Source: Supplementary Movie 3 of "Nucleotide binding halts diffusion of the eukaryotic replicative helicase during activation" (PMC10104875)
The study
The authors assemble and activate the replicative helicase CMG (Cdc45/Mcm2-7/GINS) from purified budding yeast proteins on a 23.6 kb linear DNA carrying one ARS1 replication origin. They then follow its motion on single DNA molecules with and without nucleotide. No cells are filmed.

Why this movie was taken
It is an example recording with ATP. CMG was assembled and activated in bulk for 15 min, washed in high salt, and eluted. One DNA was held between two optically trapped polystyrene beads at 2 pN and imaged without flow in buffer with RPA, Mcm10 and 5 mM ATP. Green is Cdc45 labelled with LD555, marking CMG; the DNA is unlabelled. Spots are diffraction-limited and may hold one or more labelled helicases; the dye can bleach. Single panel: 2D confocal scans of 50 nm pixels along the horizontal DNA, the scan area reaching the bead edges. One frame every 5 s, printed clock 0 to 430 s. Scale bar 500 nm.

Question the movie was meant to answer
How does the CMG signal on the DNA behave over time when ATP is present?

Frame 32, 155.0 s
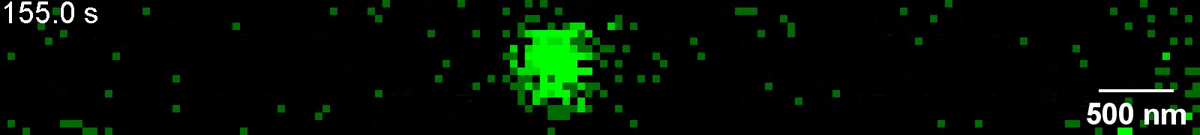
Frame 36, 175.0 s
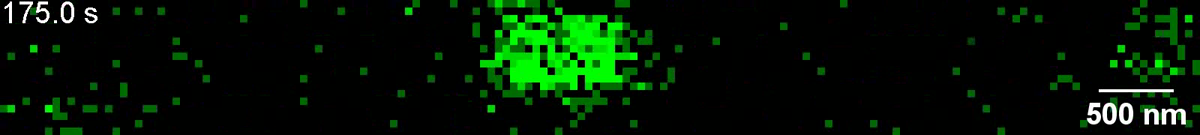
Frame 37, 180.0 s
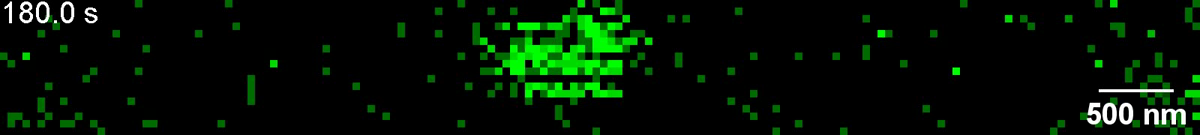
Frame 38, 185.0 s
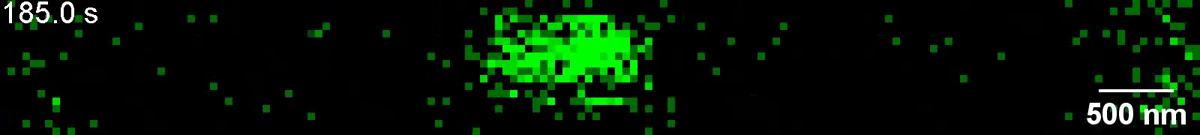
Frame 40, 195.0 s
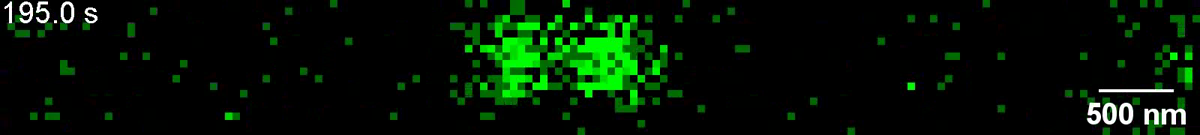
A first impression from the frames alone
The split is an abrupt jump in both directions, too fast for known CMG unwinding; it could be release of coupled helicases holding a DNA loop. Frames: the cluster is compact through 155-160 s, then widens both ways by 165 s. The notes fit two centres about 350 nm apart at 165 s and 430 nm at 175 s. At about 3 bp per nm that is roughly 1 kb within one or two scans, on the order of 100 bp per second or more. The later separation is far slower. Established: reported yeast CMG rates are 5-10 bases per second on single strands. Inference: the jump is probably not two motors simply starting to walk. One untested idea is that sister (or neighbouring) CMGs stayed physically coupled and reeled in DNA as a loop, then let go. A spacing of 350-430 nm is close to what two helicases at about 3-4 bp per second each would gather in 160 s. A pre-existing loop bridged by two CMGs, a short slide on duplex DNA, or a dark dye recovering at a second position would also fit.

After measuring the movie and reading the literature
One helicase cluster opens abruptly and brightens
In one recorded molecule, a still cluster of labelled DNA-unwinding machines opened into two spots about 350 nm apart within 5-10 seconds, moving both ways, while the total light rose by about one dye; the cause is not known.

What could not be tested comes first: the movie carries no force record, the paper's second split is not available, and neither other movie contains a split. Everything below concerns one molecule, and its cause is untested.

CMG helicases are expected to leave an origin as two sisters walking apart at a few base pairs per second. Here the labelled cluster sat still for 160 s and then opened. Fits that allow for the clipped photon counts put the separation at 0-100 nm at 155 s, about 200 at 160 s and 350-400 at 165 s. Later growth was about 5-10 nm/s. A fast phase of at least about 20 nm/s is favoured, although up to 150 nm of earlier separation is allowed. Both sides moved and no emitter stayed at the old position. The observation holds.

The interpretation holds in part. Twenty nm/s shared by two motors is about 30 bp/s each, well above the usual 5 bp/s but inside the paper's rare tail to 45 bp/s. 'Too fast for CMG' is not shown. An apparent fast step in Movie 1 that I had used as support was a scale-bar artefact; masked, that spot peaks near 21 bp/s over a stretch. Passive sliding is possible but large for the paper's representative diffusion constant, and ATP is reported to halt it. Some release of held-together helicases fits best, at about 45%. An actively reeled loop has no evidence here, about 5%.

Total light also rose at the split. All 26 later frames exceed the earlier median, though the ranges overlap slightly. Merging real post-split spots, which reproduces the clipping exactly, gives 334 counts against 275 seen, so saturation is not the reason. By the paper's calibration, on my inference of which instrument was used, this is about 2 dyes becoming 2.8. The right spot is brighter in 26 of 26 frames, so this example does not show two spots of half the original intensity, as the text says. Three Cdc45 would mean more than one sister pair: such spots exist (Fig. 1c) but are rare in ATP, and another group never saw more than two salt-resistant Cdc45 per loaded Mcm2-7. A dye recovering by chance, or relief of quenching, could also add the light.

The source paper reports the split but shows it every 25 s. The timing and brightness were not found in print. The deposited force and intensity files would decide.

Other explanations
1. Simultaneous motor bursts, about 25%. 20 nm/s shared is about 30 bp/s each (0.32 nm/bp assumed), inside the paper's rare tail to about 45 bp/s. So 'too fast for known CMG' is not shown. Against: two rare bursts at once. Movie 1's spot reached only 6.6 nm/s, about 21 bp/s, over its fastest stretch.
2. Brief slide on duplex, about 15%. Movie 2 shows such steps without nucleotide. Against: the paper finds ATP halts diffusion, and its representative D of 1.5e-3 kb2/s gives about 0.17 kb rms in 10 s, against about 0.4 and 0.7 kb here (inference).
3. Actively reeled loop then release (first reader's idea), about 5%. No evidence in the movie. A worm-like-chain estimate says reeling 340 nm at fixed bead distance would raise 2 pN to about 5 pN; needs the force record. Spot height before/after, 2.93/3.22 px, is not diagnostic because it was 3.12 at 0-75 s.
4. Fixed dark dye switching on as the whole explanation, about 5%: rejected as a full account by a check. It could explain the extra light beside a real move; chance coincidence within 5 s of 160 s is about 3% (inference).
5. Relief of dye quenching: could explain the extra light; untested.
6. Bead slip: shifts both spots together, not apart; bead-edge limits too wide to test.

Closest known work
PMC10104875 (source, opened) is nearest: the same split and its direction. Left as new: timing of the opening, and the brightness rise with unequal spots, in one molecule.
PMC7954526 (opened): Cdc45 counting; never more than two salt-resistant Cdc45 per loaded Mcm2-7 (0 of 202); no splitting in the passages read.
PMC6800005 (opened): Ctf4 joins two CMGs with DNA loops and says only dissociated factories would be visible on doubly tethered DNA. Needs Ctf4, absent from the listed imaging buffer.
PMC13536934 (preprint, opened): human sister replisomes coupled at about 40 nm; no release event in passages read.
PMC7382467 (opened): CMG rates 0.1-10 bp/s.
PMC6634965, PMC10756200: abstracts only.

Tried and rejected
- Movie 1 'burst' of 234 nm: my own error, caused by the printed scale bar; masked refit gives steps of 134, 113 and 96 nm.
- Saturation as cause of the brightness rise: rejected by merging real spots.
- Steady opening hidden by blur: rejected by likelihood, with earlier 100-150 nm allowed.
- Fixed emitter at the old site: rejected from 165 s.
- Contrast change: levels constant.
- Timing within frame 33, spot height as tension gauge, bead-edge shift: not informative.

